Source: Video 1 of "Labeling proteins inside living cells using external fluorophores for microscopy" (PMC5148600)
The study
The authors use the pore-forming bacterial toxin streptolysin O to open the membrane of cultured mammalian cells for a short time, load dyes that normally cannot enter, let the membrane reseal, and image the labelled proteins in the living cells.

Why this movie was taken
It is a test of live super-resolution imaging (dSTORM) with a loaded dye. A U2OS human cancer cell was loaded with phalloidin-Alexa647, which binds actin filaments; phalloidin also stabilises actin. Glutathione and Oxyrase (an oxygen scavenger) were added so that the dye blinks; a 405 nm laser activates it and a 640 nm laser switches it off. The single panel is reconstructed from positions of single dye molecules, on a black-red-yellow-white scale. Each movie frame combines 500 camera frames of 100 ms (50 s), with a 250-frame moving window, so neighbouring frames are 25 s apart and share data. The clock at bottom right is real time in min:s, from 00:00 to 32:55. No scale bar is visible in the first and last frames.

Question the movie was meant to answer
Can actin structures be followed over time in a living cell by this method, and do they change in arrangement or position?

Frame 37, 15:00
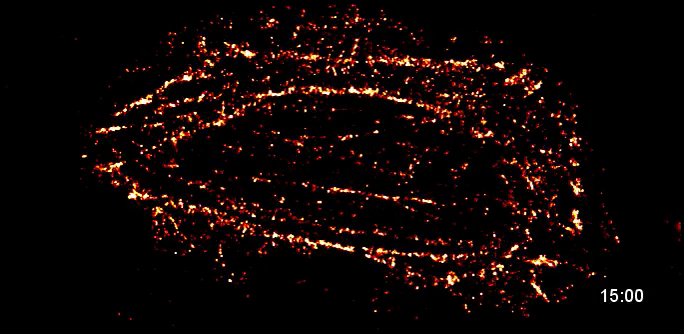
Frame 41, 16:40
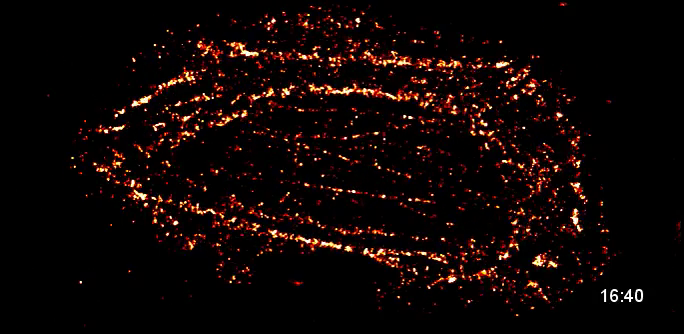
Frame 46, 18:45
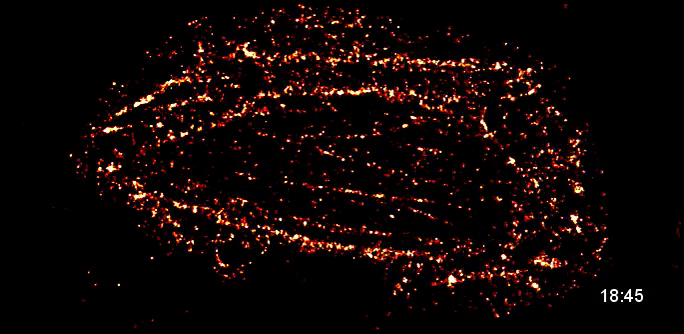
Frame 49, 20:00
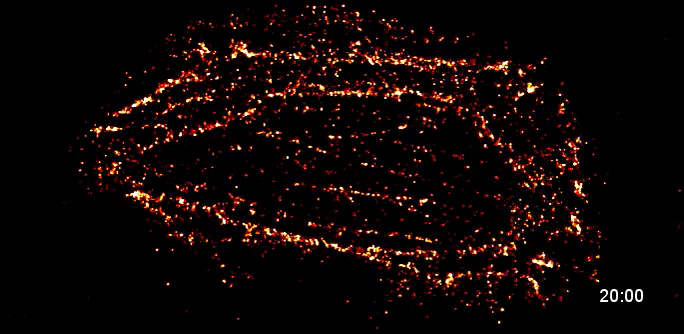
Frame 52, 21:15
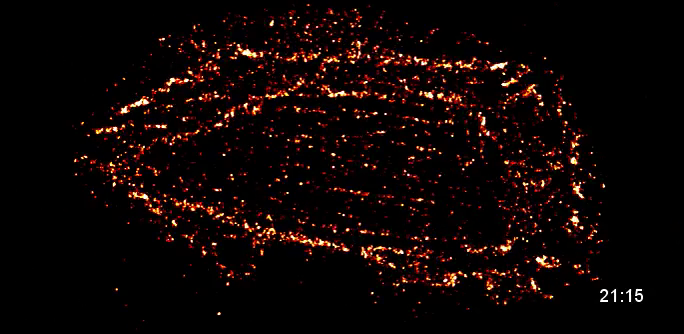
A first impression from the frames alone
The arc's crest strand may switch its end from the kinked foot to a straighter row. Seen: up to about 21:15 the bright crest strand bends at a kink and runs down into the slanted border strand at the foot. A separate row between that border and the oblique margin becomes clearer from 13:45. Around 22:30 this row and the crest lie almost on one straight line, the slanted foot breaks up after 24:10, and by 27:05 a near-horizontal strand passes where the kink was, with oblique label crossing it. Inference: a bundle under tension may have lost one attachment and joined another, straightening as it did. This could link loss of the foot strand with widening of the fan. A pre-existing strand unmasked when the foot disassembled would look similar.

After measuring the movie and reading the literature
An actin kink resolves into two crossing strands
In the one cell filmed, what looks like a bent actin cable swapping one anchor for another is better read as two overlapping cables that slide apart, one outward and still lined up with the old foot, the other inward onto a row that was there from the start.

Limits first: this is one event in one cell. Whether filaments run unbroken through the crossing, whether an adhesion let go, and how the strands lie in depth cannot be tested here.

The first reader saw an actin arc with a kinked foot that later seemed to straighten onto another row, and asked whether a tensed bundle had changed attachment. The ingredients are real. The kink is filled in 7 of 7 windows until about 23 min and then decays to 0.48. The outer foot builds up and thins. Late on, a horizontal and an oblique strand cross where the kink was.

The sequence differs. The row is present in 13 of 13 windows, from the beginning. At 22:30 row and crest are aligned, but label between them is at its lowest, 7.9±1.1 against 34.6±0.7 early and 31.9±3.3 at the end. The foot does not simply let go: its line to the outward-moving strand is 0.91-0.96 filled in 4 of 4 windows over frames 52-73. The two oblique limbs, on either side of the crossing, shift outward together by about 8-10 px, while the crest slides the other way and the row moves at most 2 px.

The simplest account is two overlapping strands. Two crest strands run in parallel early, and their light collapses into one crest at frames 17-21. From about frame 49 an upper strand separates and climbs while the main crest slides inward until it lies in line with the old row. The kink was probably the overlap. It became an X as the strands moved apart. The cause of the movement is untested.

Several measurements do not help. The foot also remains lined up with the lower crest (0.84-0.98). The row junction truly thins and refills, so some disassembly is likely too. Short pieces tested alone seldom beat displaced controls (upper limb 1 of 12, junction 0 of 12), though even the obvious row passes only 5 of 12. The fork does not spread as a clean zipper.

The paper's Fig. 3c reports the split of this arc, at about x 346-394, without following it to the narrow end. Arc fusion (PMC4714978) and stress-fibre splitting (PMC7877910) are known. What is left as new is a local geometric consequence of a published split. A swap of neighbours inside the merged section is possible but weakly supported, and I have lowered it. Video 2 has no actin, so repetition is untestable; phalloidin may itself alter the behaviour.

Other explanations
1. One tensed bundle released its foot anchor and joined another (the reader's idea), about 10%. For: the outer foot thins; the horizontal junction is full only at the end; kink fill falls to 0.48. Against: the row is old (13 of 13 windows); both oblique limbs stay aligned and move together after the supposed release; the junction is sparse at the proposed moment. Needed and untestable: adhesion marker, tension measure.
2. Pre-existing row merely unmasked as the foot thinned, about 15% as the whole account. For: the row is present throughout; label loss in the foot. Against: crest and oblique limbs move by 5-9 px, and the junction itself empties and refills.
3. Sampling, drift or focus artefact, about 5%. For: sparse blinking, shared data, no z; a strand leaving the focal plane could mimic light moving between strands at frames 17-21. Against: drift at most 0.6 px per block; oblique-margin control steady (contrast 53-70 in 9 of 9 blocks); but an empty control line reached 17 in one block, so weak contrasts are not relied on.

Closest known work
Nearest: PMC5148600 (source; passages and Fig. 3 opened). Same cell, same arc, reports the split; does not follow the strands to their ends. Left as new: only the description of how that split changes the geometry at the narrow end, in one cell.
PMC4714978 (passages opened): in U2OS cells arcs fuse laterally into thicker bundles, often starting at junctions with dorsal fibres. Same kind as the collapse at frames 17-21; no later re-separation in the passages read.
PMC7877910 (passages opened): says ventral stress fibres can split into adjacent ones, citing Young & Higgs 2018 (not opened), and that bundles can use adhesions previously joined to other bundles or end on a mesh of bundles. Differs: newly formed cortical fibres.
Searches gave no closer title or abstract.

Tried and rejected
First drift script failed; redone by cross-correlation. Minimum-cost route tracing did not discriminate from displaced controls. Single-segment fill is weak where neighbours fall within the search width. Short-piece nulls have low power. The box angle at the kink (33 falling to 14-17 degrees, two failed fits at -68 and -13) mixes strands and is not used. Frame splice at 17-21 rejected: light shifts over about 5 frames, mean brightness is steady, outer row within y 56-58. Earlier statement that the lower daughter stays put was wrong: it slides inward by about 7-8 px from frame 19 to the end. Earlier statement of an exchange of both ends is withdrawn. Frames 1-8 are dim and unreliable.

